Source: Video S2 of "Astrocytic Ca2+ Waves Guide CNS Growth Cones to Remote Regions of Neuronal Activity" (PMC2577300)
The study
The authors grow dissociated newborn rat hippocampal neurons together with glia on silicon wafers. They use photoconductive stimulation (light on a chosen area plus brief voltage pulses across the wafer) to make neurons in that area fire, and test how nearby axonal growth cones behave.

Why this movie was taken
It follows VAMP-2, a SNARE protein linked to membrane addition in growing neurites, in one axonal growth cone. The neuron expresses GFP-tagged VAMP-2 (shown in grey; brighter means more VAMP-2). The protocol lights an area about 42 µm wide to one side of the growth cone and gives 30 pulses of 2 ms in 3 s. Here the area is on the growth cone's right, defined as seen from the trailing axon, not as right in the image. Its distance in this movie and the moment of stimulation are not stated. Single view, 100× objective, about 24 °C, one image per 20 s (0.05 fps), about 6 min in total; many file frames are repeats. No scale bar or clock is known.

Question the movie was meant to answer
Do the distribution of VAMP-2 and the shape of the growth cone change after the stimulation, and if so, where and when?

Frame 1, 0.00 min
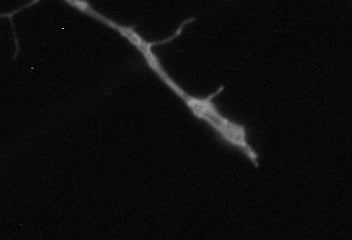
This is the leading end of a hippocampal axon. Its growth cone steers by extending actin-based filopodia and lamellipodia, while microtubules bring vesicles down the shaft and into the cone's centre. VAMP-2 is a vesicle SNARE: paired with plasma-membrane SNAREs it drives fusion. In other work it is required for L1-mediated chemoattraction [PMC6029812], whereas silencing it in cultured hippocampal neurons did not stop them polarising and forming an axon [PMC4860833], so it may matter more for steering than for growth itself. GFP-VAMP-2 marks both vesicles awaiting fusion and VAMP-2 already delivered to the surface, and brightness alone cannot separate the two. The experiment asks whether firing neurons to the cone's right, probably by releasing a diffusible signal such as transmitter, change where this cone sends its membrane supply and how it is shaped.

At the start, the cone is long and slender, more like an advancing or resting cone than a widely spread one. VAMP-2 fills its body from the neck to the blunt front, somewhat brighter at the neck, with no clear bias to either flank; the thicker parts probably look brighter partly because they hold more volume. A narrow process carries VAMP-2 ahead of the front. One short filopodium leaves the neck, and a longer thin side process leaves the shaft behind, both on the left, away from the side to be stimulated. The right flank is smooth, so new protrusions there would stand out.

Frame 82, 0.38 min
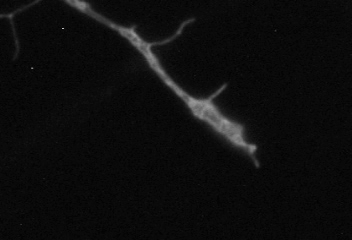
The growth cone is remodelling its tip while the rest of it stays almost still. VAMP-2-bearing membrane has gathered into a small knob where the leading process leaves the front, and only a thin strand still reaches ahead of it. The front's left shoulder has pulled in slightly, so the body now tapers into this knob. Probably actin is reshaping the tip, and membrane and cytoplasm flow into its base; local vesicle fusion could contribute, but this marker cannot show that. The strand's end has barely advanced, so this is redistribution more than growth.

The neck filopodium has lengthened slightly and straightened, as an actin-driven protrusion would. A compact VAMP-2 spot showed briefly in the shaft behind the neck and then faded, possibly a vesicle carrier in transit, though its arrival at the cone was not seen.

The right flank remains smooth, with no VAMP-2 bias toward it. These changes look like ordinary exploratory activity, with no turning response yet.

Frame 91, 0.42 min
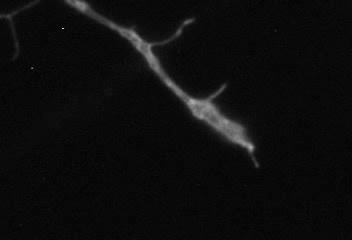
The growth cone is still reshaping its front without advancing. The knob at the tip has lost its sideways flare and drawn in slightly, becoming a compact VAMP-2-rich point joined to the body. Beside it, the left shoulder has a rounder, softer outline and fills some of the notch that separated it from the knob, partly reversing its earlier pull-in. Probably actin is withdrawing the flare while a thin veil of membrane spreads at the shoulder, though a slight focus shift could also soften that edge. The brighter tip could be membrane packed into less space, so it need not mean new vesicle delivery.

The new shape appears in one step, as VAMP-2 signal dims by about 15% in the shaft, side process and cone alike and then recovers a couple of seconds later. Such a uniform dip is optical, not VAMP-2 loss, and recording may have been interrupted there, so the true pace of the change is unknown.

The VAMP-2-poor pocket in the rear half of the body, present since the start, persists, perhaps an organelle that excludes the marker.

The leading strand and neck filopodium have hardly changed length. The right flank is smooth and without protrusions, so the only shape changes are at the tip and on the left, and nothing yet suggests a turn toward the stimulated side.

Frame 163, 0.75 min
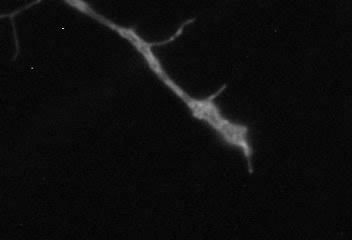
The growth cone is reorienting its tip: the leading strand has swung toward the cone's right, the side to be stimulated, and the knob at its base has stretched into a VAMP-2-bearing taper continuous with it. The strand's end moved mostly sideways, so this is pivoting rather than advance. Probably the filopodial actin core shifted at its root or released an adhesion while membrane flowed into the taper; fusion of new vesicles is not needed to explain it.

At the same time, the front's left shoulder has spread into a squared corner, probably a small actin-driven lamellipodial protrusion, which strengthens the earlier reading of a membrane veil there. The body behind it has narrowed to a waist, perhaps through contraction or flow of contents forward.

The front is thus active on both sides. The right flank has made no new protrusions and VAMP-2 shows no clear bias toward it. With stimulation time unknown, the strand's swing could be ordinary searching or an early response.

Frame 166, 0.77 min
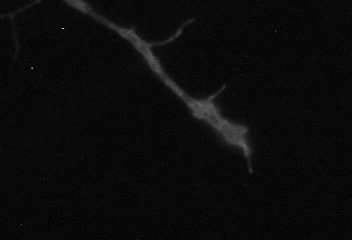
The growth cone is holding its shape: the strand still points toward the cone's right, the left shoulder keeps its squared corner, and the neck filopodium is unchanged in length. The right flank has made no new protrusion, so the earlier pivot has neither continued nor reversed.

GFP-VAMP-2 signal drops abruptly and to a similar degree in the shaft, side process, cone and neighbouring neurite. Vesicle fusion, retrieval or transport would move VAMP-2 locally and change its pattern, but the pattern here is largely preserved, with the taper at the strand's base still relatively bright. The drop is therefore most likely optical, such as weaker excitation or bleaching, and not VAMP-2 loss. It could coincide with a pause or light exposure around stimulation, but that is a guess. From here, VAMP-2 changes are best judged by comparing one part of the cone with another, not by absolute brightness.

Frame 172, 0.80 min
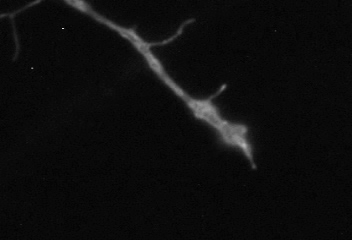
The growth cone is reshaping its leading tip again. The strand has shortened slightly and swung back toward the cone's left, away from the side to be stimulated, while its base has broadened into a smooth wedge. This undoes part of the earlier rightward pivot, which now looks more like ordinary searching than the start of a turn. Probably the strand's actin core pulled back and membrane filled in around its base.

VAMP-2 is now relatively concentrated in that wedge compared with the left shoulder, which has rounded into a lobe. The neck filopodium, hardly longer, has gained a VAMP-2-rich swelling at its tip. Vesicles or surface VAMP-2 may have moved in, but local thickening could look the same.

Signal has recovered throughout the neuron in one step, supporting an optical cause for the earlier drop and ruling out bleaching. The right flank bulges marginally at the front, perhaps only because it is brighter, and bears no filopodium.

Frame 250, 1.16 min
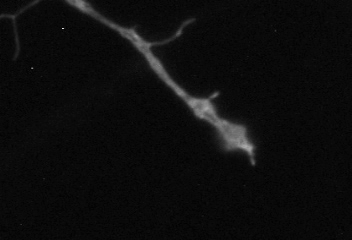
The growth cone is withdrawing protrusion on its left while its front spreads toward the right, the side to be stimulated. The neck filopodium shortens to about half its length, first in one clear step and then gradually, keeping its VAMP-2-rich tip. Probably its actin core is being drawn back or disassembled faster than it grows. The left shoulder's lobe also flattens into the body.

Meanwhile, the right front flank fills out into a soft-edged, VAMP-2-bearing corner. This is its first clear expansion, so the slight bulge noted earlier was probably real. It looks like a low lamellipodial veil, though slightly out-of-focus membrane could have the same blurred edge. VAMP-2 there is no denser than in the body, so cytoplasm and membrane may simply have flowed in without local fusion.

The leading strand shortens slightly as VAMP-2 gathers in an angular knob at its base. This left-right asymmetry fits an early turn toward the stimulated side, but ordinary exploration remains possible without the stimulus time.

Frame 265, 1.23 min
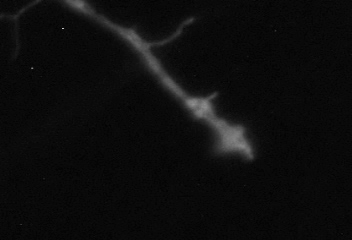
The growth cone extends its veil on the right, the side to be stimulated, while drawing in its leading strand. In one step, the soft-edged right corner spreads outward into a broader, fainter VAMP-2-bearing sheet, supporting the earlier reading of a lamellipodial veil. The strand shortens, and its knob flattens into a straight taper along the front's left margin. Probably actin assembly pushes the veil out while the strand's actin core is pulled back, redistributing membrane between them. VAMP-2 is denser along the taper than in the veil, so the spreading edge shows no local enrichment, though a thin sheet would look dim anyway.

The left shoulder retains a small nub and the neck filopodium stays short, so the front's growth is now biased to the right. The shape then holds, but repeated images cannot establish a true pause. The final blurring and dimming affect the whole neuron, indicating defocus rather than VAMP-2 dispersal or further spreading.

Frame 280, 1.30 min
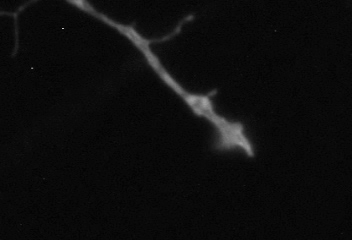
The growth cone holds its lopsided shape, with the veil still spread on the right, toward the side to be stimulated, and the strand and neck filopodium almost unchanged in length. Focus returns partway through, so the sharper outlines and the narrower-looking shaft are optical, and VAMP-2 has not been redistributed to the axon.

The refocus does tell us something about the veil. Its outer edge stays diffuse while the shaft, left shoulder and strand turn crisp, so this membrane probably lies at a different height from them, perhaps as a sheet or ruffle lifted off the substrate. Its true width may therefore be less than the earlier notes implied, and a veil not yet adhered could still be withdrawn. VAMP-2 remains denser in the body and along the strand's base than in the veil, giving no sign of preferential delivery to the right.

In the neck, VAMP-2 surrounds a dimmer pocket that stays through the refocus, consistent with an organelle that excludes the marker. The rightward bias persists, but it has not become a turn.

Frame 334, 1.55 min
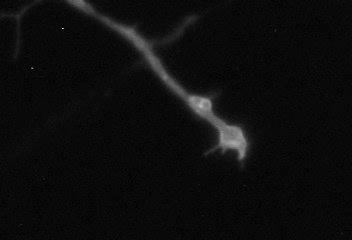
The growth cone now puts out filopodia on its right, toward the side to be stimulated, and swings its leading strand the same way. Focus has moved from the shaft to the front's plane, resolving the earlier veil as a compact corner bearing a thin filopodium, so its apparent breadth was partly blur. The filopodium may have been hidden before, but it lengthens after the refocus and a second short spike appears beside it, so probably actin is polymerising there. The strand then hooks rightward as the left shoulder rounds off, giving the front a squarer outline.

VAMP-2 is concentrated along the strand's base and front margin, and the new filopodium is dim, so delivery to the right is still not evident. In the neck, VAMP-2 outlines a dark pocket, probably a vacuole or large endosome, and a VAMP-2 spot in the shaft stays put, like a paused carrier.

The rightward bias is stronger, but the axon has not turned, and stimulation timing remains unknown. The faint process reaching right from the shaft was probably just out of focus earlier.

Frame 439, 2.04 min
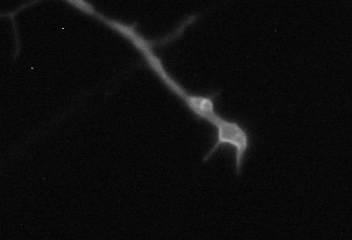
The growth cone is consolidating its protrusions toward the right, the side to be stimulated. The right filopodium lengthens steadily by about a third and angles forward, while the small spike beside it disappears within about ten seconds, probably absorbed into the edge or disassembled. The leading strand narrows and swings slightly further right early on, then keeps extending more slowly, giving the front a hook. Actin assembly probably drives both extensions, while tension between their bases pulls the intervening membrane into a smooth, inward-curving edge.

VAMP-2 now outlines this edge and the adjoining right flank more strongly than the body interior, with no equally crisp rim on the left. This is the first sign of a rightward VAMP-2 bias; local delivery and fusion could produce it, but so could sharper focus on folded or edge-on membrane.

In the neck, VAMP-2 still rings the probable vacuole. The shaft spot vanishes early, so it has moved or left focus. The axon behind has not bent, so the turn remains confined to the cone.

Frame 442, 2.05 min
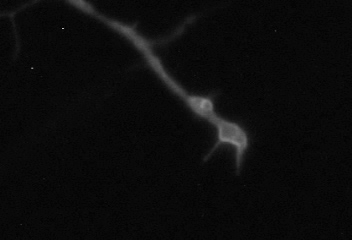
The growth cone keeps its rightward-biased shape. The right filopodium and hooked leading strand hold their lengths and angles, the edge between them stays curved inward, and the axon behind remains unbent. The interval is too short to show that actin assembly has paused.

GFP-VAMP-2 signal falls in one step in the shaft, left side process, cone and neighbouring neurite alike, with slight softening, so the cause is most likely optical, as at 0.77 min, and not VAMP-2 retrieval or export. Because this kind of drop has now recurred, it cannot by itself date the stimulation, which weakens my earlier guess.

Relative to the cone's interior, VAMP-2 still outlines the front margin and right flank, though with less contrast. The rightward bias therefore survives the dimming, but nothing here separates local fusion from folded or edge-on membrane. The probable vacuole in the neck also stays in place, its VAMP-2 ring only blurrier.

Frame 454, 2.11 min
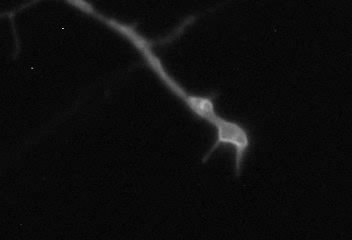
The growth cone holds its rightward-biased shape, toward the side to be stimulated. The right filopodium and hooked leading strand keep their angles and look at most marginally longer, which sharper outlines alone could explain. Their actin cores are probably near balance between assembly and retraction, though the interval is too short to show it. The axon behind remains unbent.

VAMP-2 signal stays low, then recovers in one step in the shaft, cone and side process together. Neither vesicle delivery nor resynthesis could restore it everywhere at once, so the earlier drop was optical, and permanent bleaching or VAMP-2 loss is ruled out.

With contrast restored, VAMP-2 again outlines the inward-curved front margin and right flank, as well as the strand's base on the left. The rim is therefore not exclusive to the right and fits membrane seen edge-on at least as well as directed fusion. In the neck, VAMP-2 still rings the probable vacuole, which has not moved.

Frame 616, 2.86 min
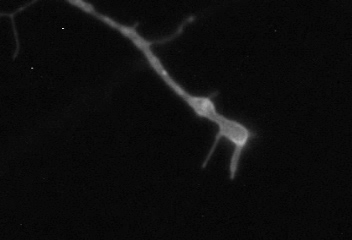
The growth cone is trading sheet-like membrane for finger-like protrusions on its right, the side to be stimulated. The veil corner there draws in, so the flank curves deeply inward and the body narrows, while the right filopodium's base shifts rearward. The filopodium looks about half as long again, partly because its base receded and partly because its tip advanced. The leading strand thickens, lengthens slightly and bends further right. Probably actin assembly extends both processes while membrane from the corner flows into them; the thicker strand may also be receiving cytoplasm. A tiny new spike at the front's left shows that protrusion is not exclusively rightward.

VAMP-2's sharp rim along the right flank fades as the corner withdraws and focus shifts, favouring folded membrane over directed fusion; the brightest margin is now at the strand's base. The shaft's VAMP-2 spot reappears as the shaft sharpens, so its earlier loss was probably defocus. The neck's probable vacuole is less distinct, perhaps for the same reason. The axon has not turned.

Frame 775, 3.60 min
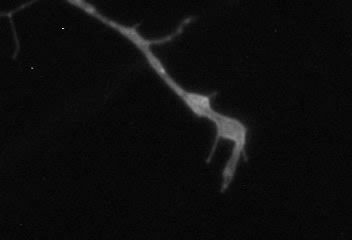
The growth cone is committing its membrane and cytoplasm to one process: the former leading strand, which bends toward the side to be stimulated. It steadily lengthens by about 40% and widens along its length, with a VAMP-2-filled swelling behind its tapered tip. Actin probably pushes the tip while cytoplasm, and perhaps microtubules, fill the process behind it, as in the engorgement step known from other growth cones. Such filling could bring VAMP-2 vesicles for fusion, but added volume alone would also brighten it, and the swelling stays dimmer than the cone body.

The right filopodium holds at first, then draws back by about a fifth, so growth now favours the leading process over every other rightward protrusion. A thin filopodium appears late on that process's left side; it may be the earlier left spike swung forward, or newly in focus.

VAMP-2's bright margin at the process's base fades as the swelling forms, consistent with forward redistribution, though focus changed too. The neck becomes angular and its probable vacuole is no longer distinct. The front is now clearly turned right, while the axon behind has not bent; without the stimulus time, cause remains open.

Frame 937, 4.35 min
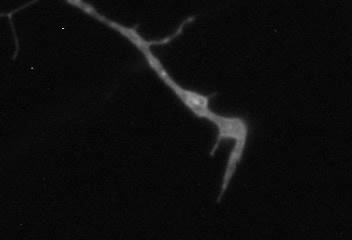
The growth cone continues to consolidate into one leading process bent toward its right, the side to be stimulated. That process lengthens by roughly a fifth in two spurts: a short one at the start, then a stall near 3.8 min, then a larger one from about 3.9 to 4.2 min. Its swelling behind the tip smooths into an even taper, probably as actin advances the tip and cytoplasm spreads along it. The thin filopodium on its left folds in against it and disappears by about 4.0 min, probably merging by adhesion or lateral flow of its actin root; the second spurt starts around this merger, which may be chance. The right filopodium shortens by about a quarter, so competing protrusions keep losing out.

In the neck, the dark pocket becomes distinct again, so its earlier loss was probably defocus. A compact VAMP-2 spot then appears beside it and persists, while the shaft's spot stays put. This may be clustering vesicles or an endosome, though focus could contribute. It is behind the turn, so VAMP-2 concentration does not track the growing tip. The axon behind remains unbent.

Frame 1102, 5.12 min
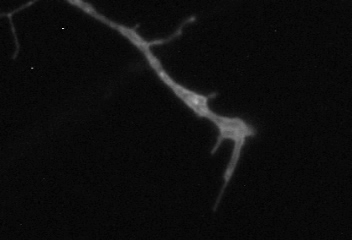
The growth cone is no longer putting everything into its right-turned process: it opens a second protrusion at the outer, left corner of the bend, away from the side to be stimulated. A faint haze of VAMP-2 appears there after about 4.6 min and grows steadily into a short, soft-edged wedge, probably an actin-driven veil or ruffle partly lifted off the substrate.

Meanwhile the leading process lengthens by about 15% but slims, and its distal half thins from a filled taper to a filopodium-like thread. A small VAMP-2 swelling marks where the thicker part ends. The process now holds a smaller share of the cone's VAMP-2 signal, about 15% against 19% before. Probably actin still advances the tip while cytoplasm draws back toward the cone, so the filling noted earlier is partly reversible. The right filopodium shortens only marginally.

Faint VAMP-2 streaks in the front body may be membrane folds or vesicles along microtubules. The neck and shaft VAMP-2 spots persist, giving no sign of delivery to either tip. The rightward turn holds, but less exclusively, and the axon remains unbent.

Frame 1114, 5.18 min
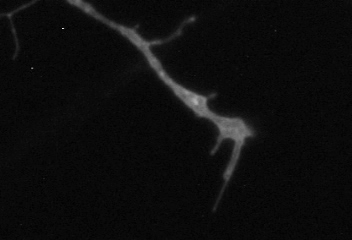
The growth cone holds both protrusions. The leading process stays bent toward the side to be stimulated, with its thread-like end no longer or shorter. The wedge at the outer, left corner of the bend has neither spread further nor retracted. The right filopodium and the neck filopodium also keep their lengths, and the axon behind remains unbent. The interval covers only about 4 s on the labels, so it cannot show that actin assembly has stopped at either site.

VAMP-2 keeps its pattern too: the neck and shaft spots stay in place, more like a stationary endosome, vesicle cluster or paused carriers than cargo moving steadily toward a tip. The faint streaks in the front body become less distinct, but a slight focus change could do this, so they are weak evidence for vesicles along microtubules. Neither the wedge nor the right-turned process gains VAMP-2 relative to the cone body, so there is still no sign of directed delivery.

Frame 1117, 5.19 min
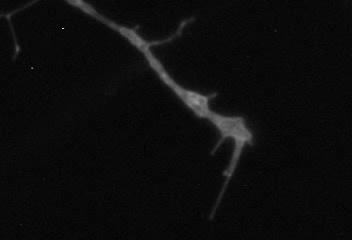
The growth cone's right-turned leading process is suddenly longer, while the rest of that side is thinner. The process's thread-like end gains about a tenth of the whole process and keeps its direction, probably by actin assembly at the tip. That gain, in a single step, equals what the process had added over roughly the previous 0.6 min. In the same step VAMP-2 dims by about 10% in shaft, side process and cone alike, an optical change. Recording was therefore probably interrupted here, and these changes built up over an unknown, longer time and are not one rapid burst of growth.

The process's VAMP-2 swelling shrinks to a small bump on one side, supporting the idea that cytoplasm drains toward the cone. The right filopodium keeps its length but slims, especially at its base. At the outer, left corner of the bend, the wedge sharpens into an angular edge with a tiny forward-pointing spike, so a filopodium may be starting there; refocusing may also have revealed it.

In the neck, VAMP-2 now outlines several dark pockets, and its bright spot dims into the rim between them. My earlier reading of one vacuole beside a vesicle cluster was therefore probably too simple: several vacuoles with overlapping membranes fit better, though focus contributes. VAMP-2 is still not enriched at the advancing tip, and the axon remains unbent.

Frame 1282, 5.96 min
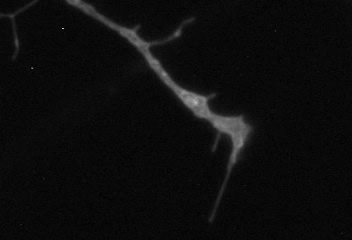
The growth cone ends the movie by drawing material back toward its body while keeping its right-turned process. The process's tip barely advances, but its VAMP-2-filled side bump moves toward the cone, slowly at first, then merging into the stem, while the base broadens into a funnel. Probably retrograde actin flow carries the bump as cytoplasm gathers at the bend, which supports the earlier drainage reading.

The left spike grows briefly, then fades by mid-interval, perhaps folding against the process beside a VAMP-2-bright patch on its margin. A soft veil and a tiny, more rearward spike remain at the outer corner.

A VAMP-2 patch builds up just behind the right filopodium's base and stays there for over half a minute, reaching about 1.4 times the level of the front body near 5.5 min. The filopodium lengthens as the patch brightens, is longest around the same time, then shortens by about a third as the patch weakens. This is the closest match yet between local VAMP-2 and protrusion on the right: clustered vesicles supplying membrane would fit, but so would a thickening or membrane fold at the base, and VAMP-2 is not seen entering the filopodium. The neck spot brightens again beside a persisting dark pocket, so a vesicle cluster or endosome remains plausible there.

The front has turned toward the stimulated side without sustained VAMP-2 enrichment at its tip. The axon behind remains unbent, and the unknown stimulus time leaves the cause open.

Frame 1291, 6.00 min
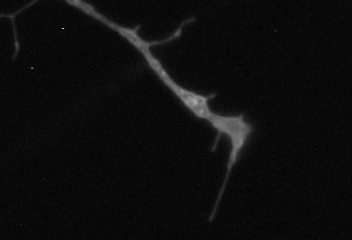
The growth cone keeps its right-turned shape. The leading process stays bent toward the side to be stimulated with its tip in place, and the right filopodium, the neck filopodium and the soft veil with its small spike at the outer corner of the bend are all essentially unchanged. The interval covers only a few seconds on the labels, so this cannot show that actin assembly and retrograde flow have balanced.

In the neck, the bright VAMP-2 spot stays beside its dark pocket, and a second dim pocket with a VAMP-2 rim becomes slightly clearer toward the front. The outlines sharpen a little too, so focus probably reveals it. It modestly supports several vacuoles or large endosomes lying together, alongside a vesicle cluster.

VAMP-2 remains strongest in the neck and body, with no enrichment in the leading process. The front has turned while the axon behind is unbent, and without the stimulus time the movie cannot say whether stimulation caused it.

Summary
A growth cone steers by letting actin-based protrusions compete, then supplying one of them with cytoplasm and membrane. VAMP-2 can drive vesicle fusion in that supply, but GFP-VAMP-2 marks both waiting vesicles and delivered protein.

At 0.00 min the cone was slender, with a leading strand and filopodia only on its left. Until about 0.8 min the strand swung right and back, like ordinary searching. From about 0.8 to 1.3 min the left shoulder and neck filopodium withdrew while a veil spread on the right; a right filopodium was visible by 1.4 min and clear by 1.55 min. The strand hooked right by 2.04 min. From about 2.6 min it lengthened and filled, becoming the dominant process by 4.4 min, while the right filopodium shortened from about 3.0 min. From about 4.6 min the left, outer corner of the bend protruded again, and the process thinned to a thread as cytoplasm probably drained toward the body. The right filopodium briefly regrew near 5.5 min. At 6.00 min the front was turned right, but the axon behind had not bent.

Speeds should be read with care. New images come every few seconds on the labels, which does not fit one image per 20 s. During the first 1.5 min the larger shape changes come as steps about every 0.2 min, and at 5.19 min the process gains a tenth of its length at once, so there were probably gaps in recording.

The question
The movie answers this partly. Shape changes clearly: compare the forward-pointing cone at 0.00 and 0.80 min with the hooked front at 2.04 min and the long, right-bent process at 4.35 and 6.00 min. The turn is toward the stimulated side and confined to the front.

VAMP-2 enters the growing process: its share of the cone's signal rises from about 12% at 2.86 min to 19% at 4.35 min, then falls to about 14% at 5.96 min. But the process stays dimmer than the body and its tip is never enriched, so added volume can explain this. The bright right margin at 2.04 min faded as the corner withdrew, and probably reflected folded or edge-on membrane; focus changes also affect it. A VAMP-2 patch at the right filopodium's base rose and fell with that filopodium's length between about 5.2 and 6.0 min, the best local match, but it could be a thickening. Other bright spots stayed in the neck and shaft. The whole-cell dimmings are optical. Without the stimulus time, changes cannot be sorted into before and after, and one cone without an unstimulated control cannot show cause.

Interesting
1. The cone turned by redirecting its existing leading strand, while the newer right filopodium shortened. Signals might bias which protrusion gets filled more than where new ones form. I am confident of the sequence, unsure of the mechanism. Imaging actin and EB3 together, with and without low-dose microtubule drugs, would test whether microtubule entry selects the winner. VAMP-2 itself may serve steering more than growth: it is required for L1-mediated attraction [PMC6029812], but hippocampal neurons still polarise and form an axon without it [PMC4860833].

2. VAMP-2 outlined dark pockets in the neck, clearest at 2.04 min. These may be large endosomes or macropinosomes that retrieve and store membrane. I am moderately confident they are organelles, since they recur through focus changes, but not of their identity; overexpression could enlarge them. Fluid-phase dextran, Rab5 or LAMP1 markers and z-stacks would help; VAMP-2-pHluorin could separate surface from acidic vesicle pools, and show whether the late patch at the right filopodium's base was fusing.

3. The filled process thinned while the outer corner protruded again, so commitment may need a continuing cue. This is a tentative reading of one cell. Repeated versus single stimulation, followed for longer with a volume marker, would test it.

